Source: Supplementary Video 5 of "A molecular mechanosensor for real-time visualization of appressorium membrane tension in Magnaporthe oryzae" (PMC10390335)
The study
The authors use fluorescence lifetime imaging of a membrane probe to study membrane tension in appressoria, the pressurised infection cells with which the rice blast fungus enters leaves. They compare the wild type with mutants, including one lacking the sensor kinase Sln1.

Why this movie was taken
Septin localisation was used as a timing reference for appressorium development, alongside the tension measurements. This is the wild-type strain Guy11, the comparison for a similar movie of the Δsln1 mutant. Spores (conidia) were placed on hydrophobic glass coverslips, where they germinate and form appressoria. Green is Sep5–GFP, a tagged core septin; the grey image is probably transmitted light (not stated). Single panel; each frame is a maximum projection of a confocal z-stack. The caption gives 5 min between frames and 0–24 h; the printed elapsed clock runs from 0 to 17 h 53 min over 202 frames, and a second printed time of day does not match it exactly. The bar in the frame reads 10 µm (the caption says 5 µm).

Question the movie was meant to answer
Where is Sep5–GFP in the cells as the appressorium develops, and does its distribution change over time?

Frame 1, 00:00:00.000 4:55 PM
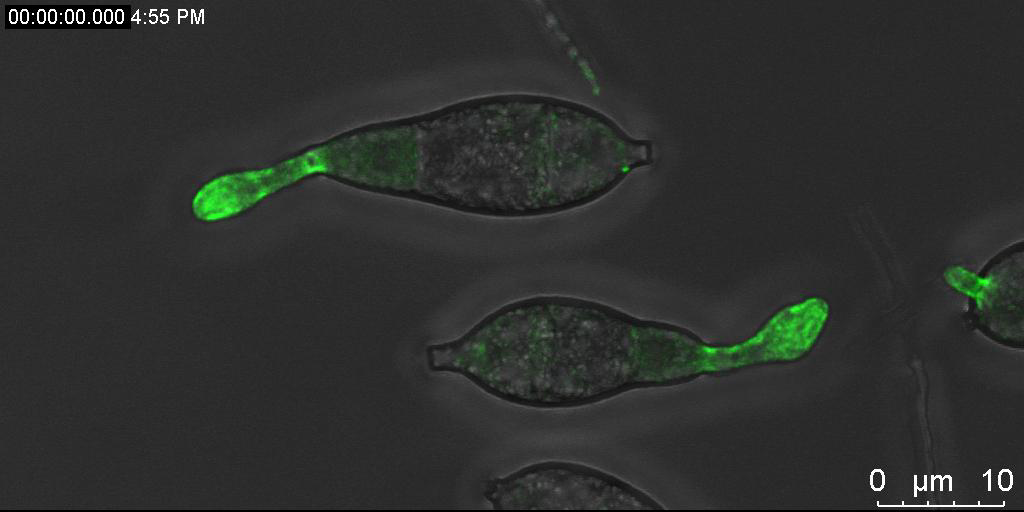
These are three-celled conidia of the rice blast fungus, germinating on a hard hydrophobic surface that stands in for the leaf. Normally the germ tube tip stops extending, swells into a dome-shaped appressorium, receives the spore's contents and builds a melanised wall. From other work, accumulated glycerol then draws in water and generates enormous turgor, and septins assemble at the base as a ring around the appressorium pore, scaffolding F-actin where the penetration peg emerges. Sln1 is thought to sense when turgor is sufficient. Sep5–GFP therefore serves here as a clock for septin organisation, against which wild-type membrane tension and the Δsln1 mutant can be compared.

At the start, the two complete conidia have each germinated from the tapered end cell, opposite the stalk-attachment stub, and their germ tube tips are already swelling, probably as incipient appressoria. The neighbour at the edge is younger, with only a short germ tube. Sep5–GFP is already polarised: it is strong in the germ tubes and tips, with patchy or streaky texture and bright margins, and enriched where tubes leave the spores, but weak in the spore bodies. No basal ring is visible, so the septin has reached the growing end without yet organising around a pore.

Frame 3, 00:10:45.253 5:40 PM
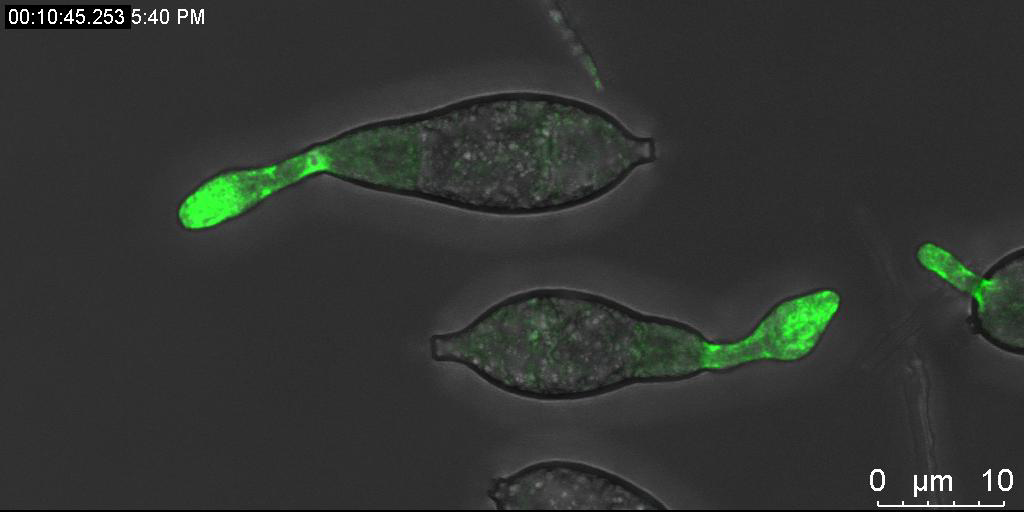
The germ tubes are still growing at their tips, and the two more advanced ones are also widening, so the switch from tube to appressorium is under way but incomplete. The younger neighbour is still in simple polarised extension: its tube lengthens by roughly 2.5–3 µm in under 11 minutes and stays narrow. The tips of the two complete germlings advance only about 1 µm. In the lower one, the swelling broadens behind a still-tapered apex, which suggests that wall and membrane delivery is spreading over the flanks while some growth persists at the tip.

Sep5–GFP stays with these growing ends. It becomes brighter and fills the upper germling's tip, and forms a coarse mesh in the lower one's swelling, strongest away from the neck. Transport from the spore or new synthesis could explain the gain, as could a thicker tip adding signal to the projection. The spore bodies remain weak, and no ring has formed, as expected well before a pore is defined.

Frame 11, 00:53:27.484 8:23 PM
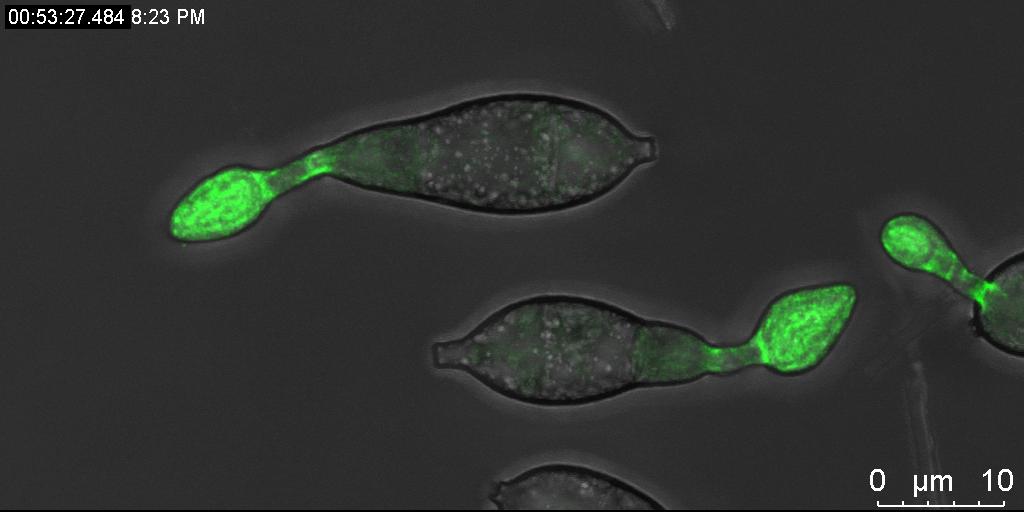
All three germlings have now shifted from tip extension to swelling, so wall and membrane are being added around the whole end of the cell. The two older tips advance only about 1 µm in 43 minutes. The lower one's swelling widens from roughly 4 to 5 µm, though its apex stays pointed. The younger neighbour elongates mainly early on, then rounds into a bulb about twice its tube's width, repeating the same program with a delay.

Sep5–GFP follows this change in growth. In the lower germling it spreads from a coarse, patchy mesh to a finer network throughout the swelling, with a clearer cortical outline, consistent with septin lining an expanding cortex. A brighter collar also develops and persists where the swelling meets the germ tube. It may mark a septin collar at the neck, where a septum later isolates the appressorium, but no cross-wall is visible. There is still no pore ring.

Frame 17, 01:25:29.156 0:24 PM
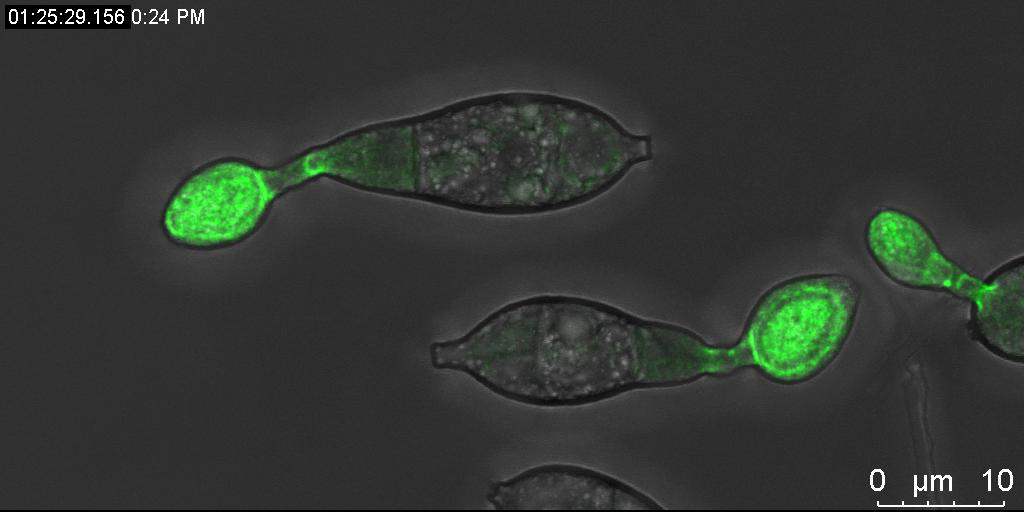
The two older germlings are finishing the switch from polar to all-round expansion. Their swellings broaden by roughly 20% with little forward advance: the upper one becomes a plump oval, while the lower one's pointed apex blunts. The neighbour still advances about 1 µm as its bulb enlarges.

In the lower germling, Sep5–GFP fades from the old apex after about 1 h 10 min and stays weak there, consistent with loss of tip polarity. The septin network now shows a cortical rim around a denser oval, separated by a dimmer band. The oval may be septin gathering at the base, but the projection cannot separate base from dome, and its filled centre is not a pore ring. The neck collar persists, and narrow bands cross the neighbour's tube, perhaps cortical septin collars.

Rounder, larger bodies appear inside the spores, probably enlarging vacuoles as reserves are mobilised, although an apparent focus shift contributes.

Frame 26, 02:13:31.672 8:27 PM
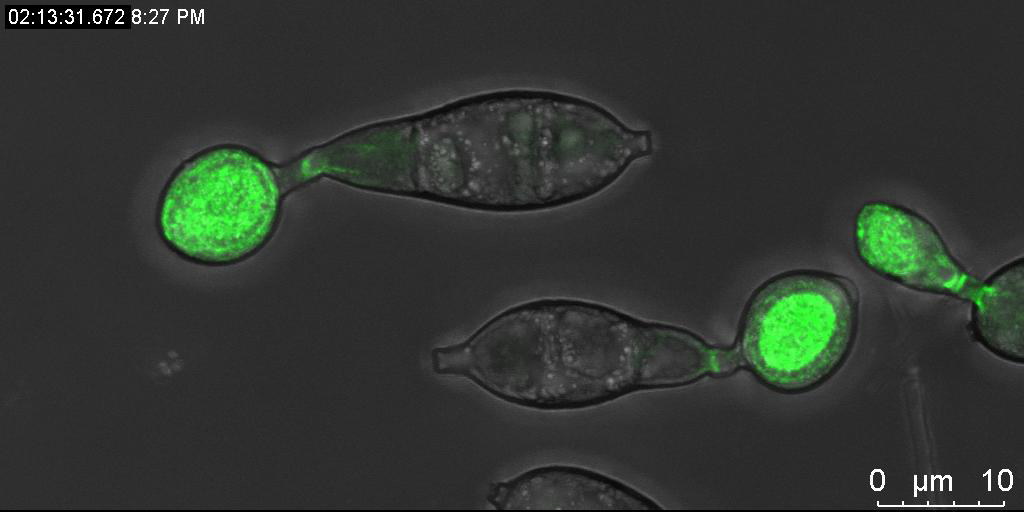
The lower appressorium is probably being sealed from its germ tube while its septin reorganises at the presumed base. At about 1 h 47 min the neck signal resolves into a tiny loop, which shrinks by 1 h 58 min and is gone by 2 h 08 min. This supports the earlier septum interpretation: a septin collar splitting and disassembling as the neck closes, although no cross-wall is resolved.

As the loop disappears, the central Sep5–GFP oval becomes a bright, sharply bounded disc about 5 by 7 µm, while the cortical rim fades. Septin is probably being redistributed from cortex to base, where the pore will form, though new synthesis could contribute. The disc is filled, so no pore ring exists yet.

The upper swelling widens to a near-circle about 9.5 µm across and transiently shows a similar rim and dense centre, following with a delay. The neighbour is still expanding and keeps its tube bands. Large vacuole-like compartments now fill much of the lower spore, consistent with its contents being recycled.

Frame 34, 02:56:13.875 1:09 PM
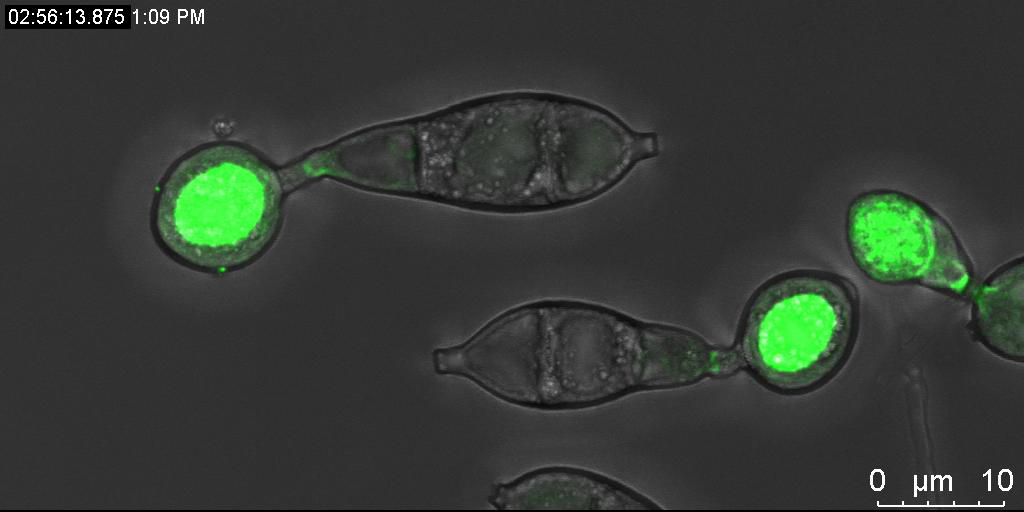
The upper appressorium now repeats the lower one's septin reorganisation, which suggests a built-in developmental sequence. The Sep5–GFP line at its neck intensifies into a bright arc at about 2 h 29 min, weakens within 5 min and is gone by 2 h 40 min, as a dense central disc emerges. By 2 h 51 min the disc is solid, about 7 µm across, and the periphery is depleted. In other work a septum forms in the germ tube neck around the time the appressorium reaches full size, and a cortical septin disk occupies its base [PMC10881174]. That fits the order seen here, although the septum itself is not resolved.

The lower disc becomes more uniform and its rim dims further, while the cell outline holds, so expansion is essentially over. Saturation could hide structure within it, but no open ring is evident. The youngest appressorium is still widening. Its tube bands resolve into one cup toward the spore end of the tube, and septin brightens through its bulb without yet forming a compact disc.

In both spores, clear vacuole-like compartments enlarge and granules crowd against the septa, consistent with continued recycling of spore contents.

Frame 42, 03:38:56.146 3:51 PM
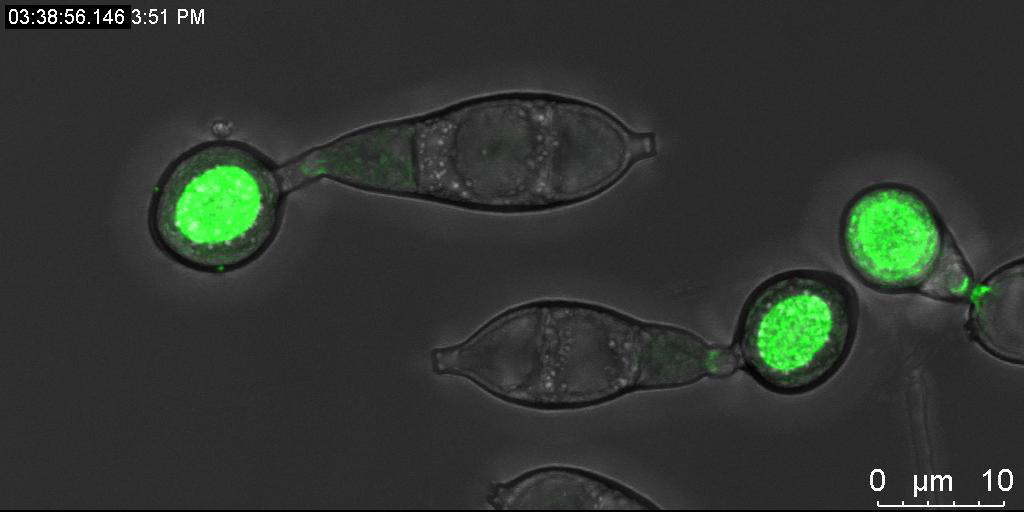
The youngest germling now becomes the third cell to go through the neck-then-base sequence, which strengthens the case for a built-in program. Its bulb rounds up, and paired Sep5–GFP bands cross the bulb–tube junction at about 3 h 12 min, fade by 3 h 23 min and are gone by 3 h 34 min. They probably mark septum formation, though no cross-wall is resolved. Septin then gathers into a broad central disc with a dimmer rim. The cup at the spore end of the tube persists throughout, so it is a separate septin structure.

The oldest, lower appressorium has moved on: from about 3 h 12 min its disc develops small gaps and becomes a coarse mesh at nearly constant size. Septin may be thinning or rearranging into a network, and lower saturation could also expose existing texture. No pore ring has opened. The upper disc stays nearly solid, lagging behind. Both older appressoria darken strongly at their margins while the youngest does not, probably early melanisation or wall thickening following each cell's own age.

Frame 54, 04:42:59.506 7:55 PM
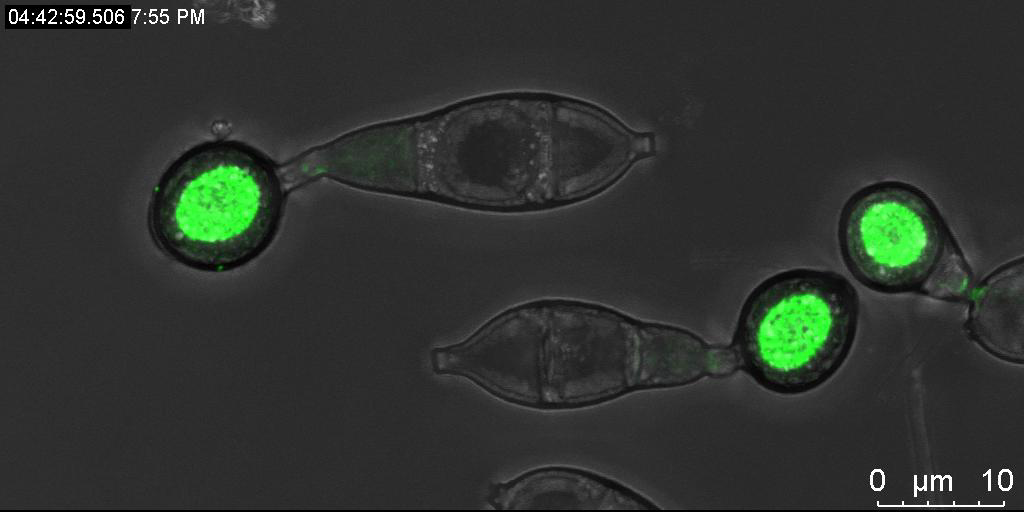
The youngest appressorium completes the septin gathering the older two showed, mostly within about 20 minutes. By 4 h 00 min its Sep5–GFP has drawn in from a diffuse field about 7 µm across to a sharp-edged disc, which then tightens slowly to roughly 5.5 µm while the rim dims and the cell's outline holds. Septin is therefore probably moving from the cortex, or being lost there, rather than the cell shrinking. The bands at the spore end of its tube also fade.

Small central gaps then appear in this disc from about 4 h 11 min, and the upper appressorium's disc becomes perforated at a similar time. All three discs are now lightly meshed, with the texture peaking in the oldest first, so it may be a stage each cell passes through, though clipped brightness could hide structure. None has opened into a pore ring.

The youngest cell's margin darkens, about an hour behind the older two, consistent with wall thickening or melanisation. The spores keep their shape while their interiors become darker and less granular, probably through further vacuolation and reserve breakdown.

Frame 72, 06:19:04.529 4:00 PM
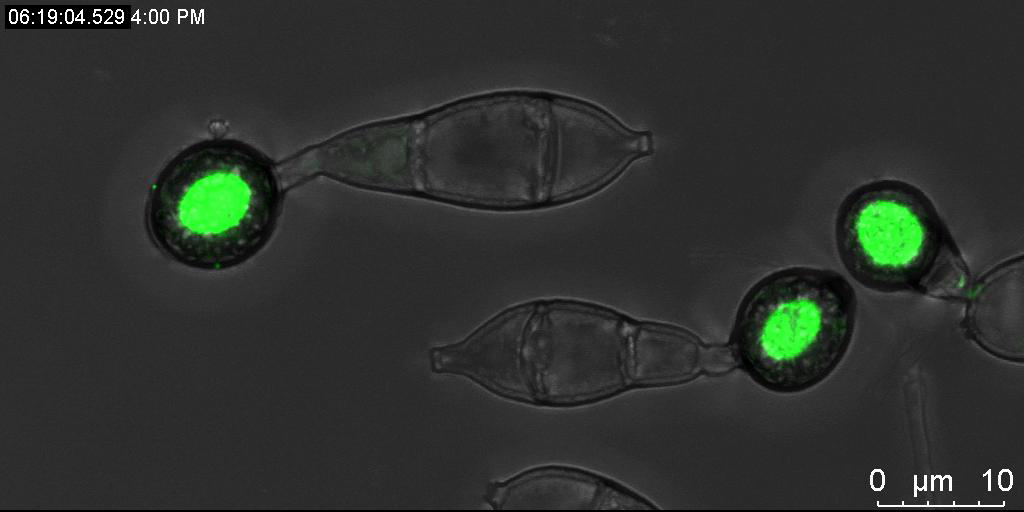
The septin at the presumed base contracts in the two older appressoria, one after the other, while the youngest lags. The lower cell's Sep5–GFP disc shrinks from about 6.7 by 5.1 µm to 5.5 by 4 µm between about 5 and 6 h. The upper disc follows from about 5 h 40 min, reaching 6.1 by 4.8 µm and still shrinking, while the youngest stays near 5.2 µm. Cell outlines barely change, so the septin patch itself is tightening or being lost at its edge. In other work an F-actin ring at the disk's periphery drives this contraction [PMC10881174], but actin is not labelled here. The mesh fills in as the discs condense, although a brightening shared by all three cells at about 5 h 30 min makes part of that optical. A small irregular gap appears centrally in the lower disc in the latest frame.

The lower spore meanwhile begins to lose turgor cell by cell. At about 5 h 58 min the septum between its middle and stalk-end cells suddenly bows toward the stalk end, as if that cell had lost pressure first, and by 6 h 19 min the bow is relaxing. Faint Sep5–GFP also disappears from its germinated cell. The appressorial margins have almost stopped darkening, so most melanisation is probably complete.

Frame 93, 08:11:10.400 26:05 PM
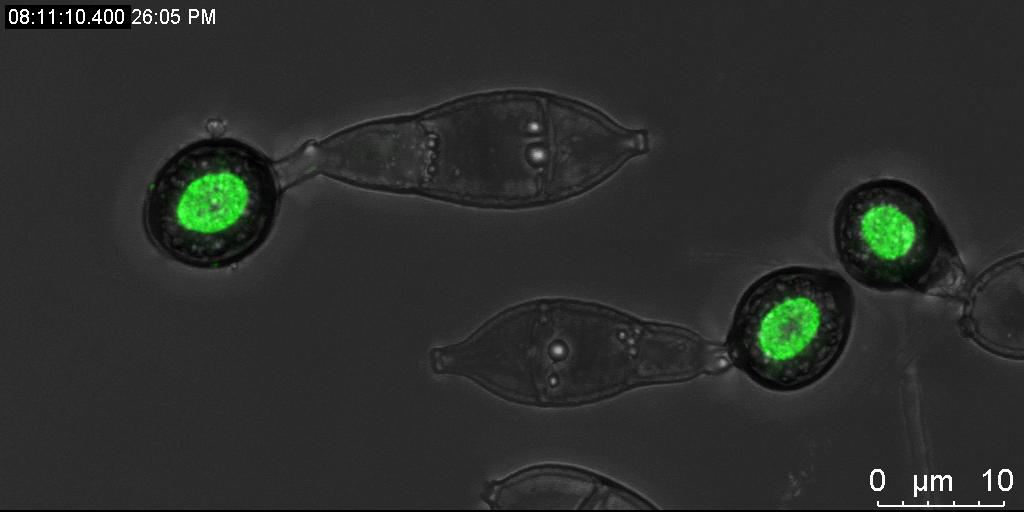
The spores are probably dying cell by cell from the stalk end, the order known from other work [PMC12089313], and the attached septin discs begin to thin at about the same times. In the lower spore, droplets line up along the relaxing septum by 6 h 24 min and have merged into large refractile spheres, probably lipid, by 6 h 56 min, so the middle cell has followed the stalk-end cell. Its Sep5–GFP disc dims centrally from about 6 h 25 min. In the upper spore the septum between middle and stalk-end cells bows toward the stalk end from about 6 h 56 min, then slackens at 7 h 28 min, and droplets appear by 7 h 45 min. This suggests pressure lost first at the stalk end and then in the middle cell. Its disc thins and turns speckled from about 7 h 05 min. The youngest germling's tube signal vanishes by 7 h 45 min, as its own disc dims. The staggered timing argues against bleaching, but which event drives which is unclear.

The lower disc keeps its size while its centre falls to about half the brightness of the surrounding band, an early step toward an annulus without a clear opening yet. The upper disc has only a tiny central gap. The youngest contracts from about 5.2 to 4.2 µm, mostly before 7 h 30 min, and dims only afterwards, so each cell contracts before it thins. The spore walls have still not collapsed.

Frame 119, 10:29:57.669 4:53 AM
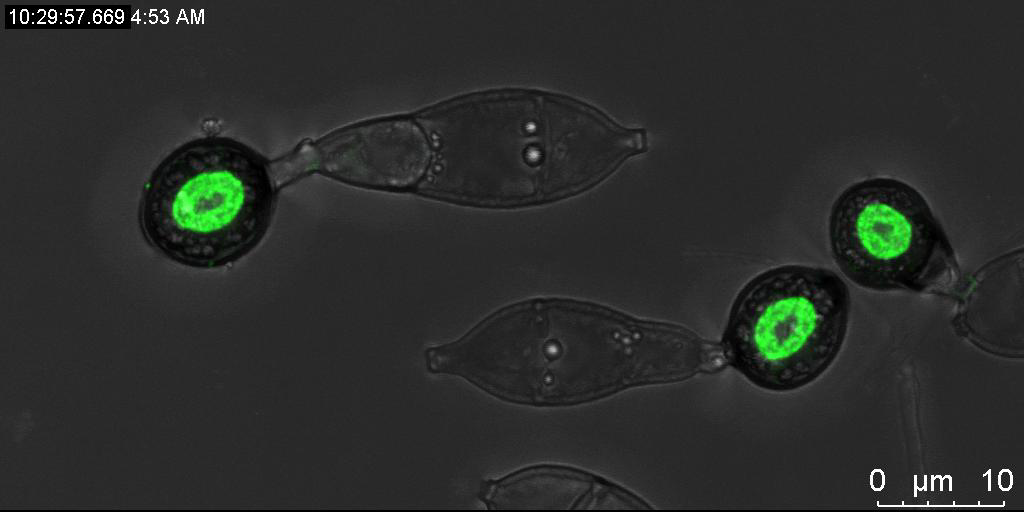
The septin discs are opening into thick rings at the presumed appressorium base, the first convincing annuli in this movie. Sep5–GFP clears from the lower cell's centre first, with a distinct gap by about 8 h 40 min, while the upper cell has only irregular gaps until a clear oval forms by 10 h 08 min. The youngest keeps a filled but dimming disc until about 9 h 20 min, then develops a small gap. All three outlines hold steady, and the surrounding band brightens modestly as the centre dims, especially in the youngest. Some septin is therefore probably shifting outward or being newly recruited to the band, rather than simply being dismantled. In other work this disk-to-ring remodelling follows a turgor threshold sensed by Sln1 [PMC10881174; PMC11808454]. The shared brightening at about 10 h reverses and is probably optical; it makes the gaps look sharper than they are just before and after.

The upper spore's germinated cell stands apart from its emptied neighbours. Its septum becomes a smooth bulge toward the middle cell by about 9 h, suggesting retained turgor, and faint septin patches reappear in it from about 10 h. A septin outline also reappears abruptly around the spore end of the youngest germ tube at 8 h 32 min, so some cytoplasm there probably persists.

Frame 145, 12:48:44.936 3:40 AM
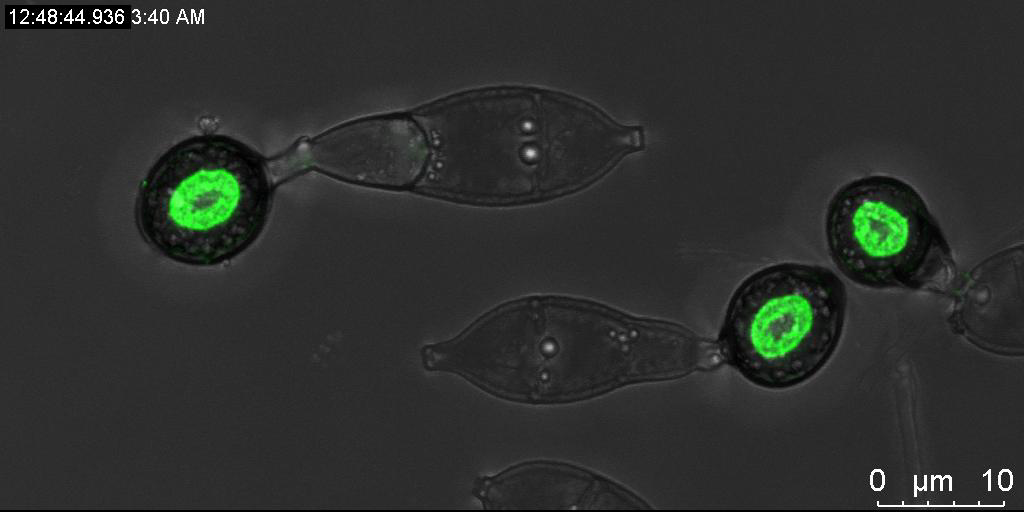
The three appressoria now hold the outer edges of their septin rings constant while the centres keep clearing at different rates. The lower ring is essentially finished: its long oval opening and smoother inner margin barely change. The upper ring's narrow slit and the youngest ring's patchy centre both go on losing Sep5–GFP, the youngest from about 0.6 to 0.45 of the band's brightness over two hours. Strands cross the youngest's gap in some frames, so it flickers in outline, but it does not refill overall. Stable outer edges fit a septin scaffold that, from other work, holds the pore while turgor acts, but no peg is visible.

Granules around the lower ring are larger and more distinct, possibly by fusion of lipid droplets or vacuoles. A large sphere appears within one frame in the youngest germling's spore at 11 h 18 min, resembling the lipid spheres that marked failing cells in the other two spores, yet traces of its septin outline persist in the adjoining tube. The upper spore's germinated cell keeps its bulging septum, while its faint septin shifts between frames, so this compartment may remain alive.

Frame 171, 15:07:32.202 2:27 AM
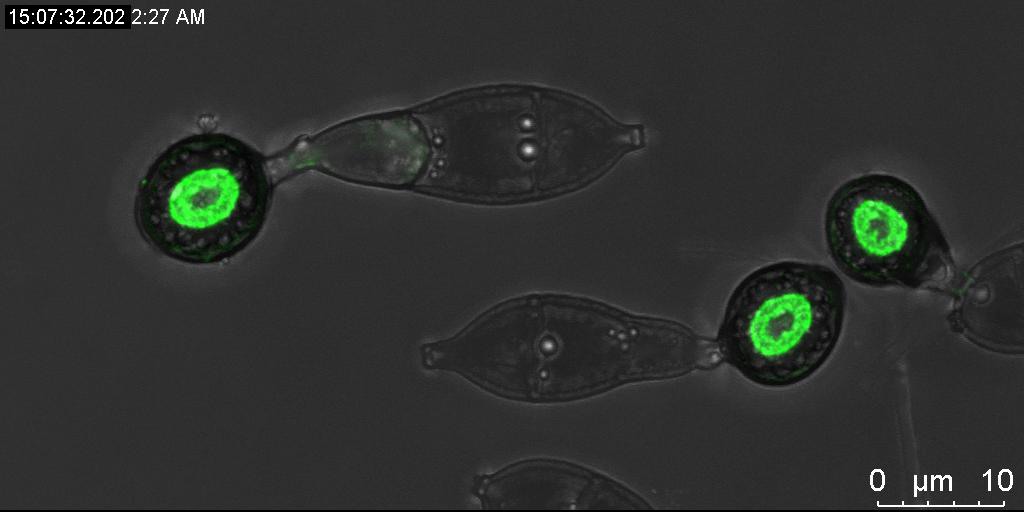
The three appressoria still hold the outer edges of their septin rings, which extends that stability to more than four hours, while two of the centres continue to clear. The lower ring's opening has reached its plateau. In the upper ring the centre falls from about 0.45 to 0.33 of the band's brightness, and the youngest falls in parallel, although septin strands still intrude there. Septin loss from the centre is therefore slow and continuous rather than a single opening event, and it finishes earliest in the oldest cell. The granules around the rings persist, and no peg is visible. Outer edges this steady cannot show whether turgor is still rising.

The other change is in the upper spore's germinated cell. Signal strengthens from about 13 h 36 min, most strongly where the germ tube leaves the spore, with hazier patches beside the bulging septum, and roughly doubles at the tube base by 15 h. Septin may be redistributing in living cytoplasm, but autofluorescence from a failing cell could look similar. A faint rim around the attached appressorium also brightens slowly, which could be cortical septin or its pigmented wall. The septum still bulges, which favours some retained turgor. The other spore compartments change little.

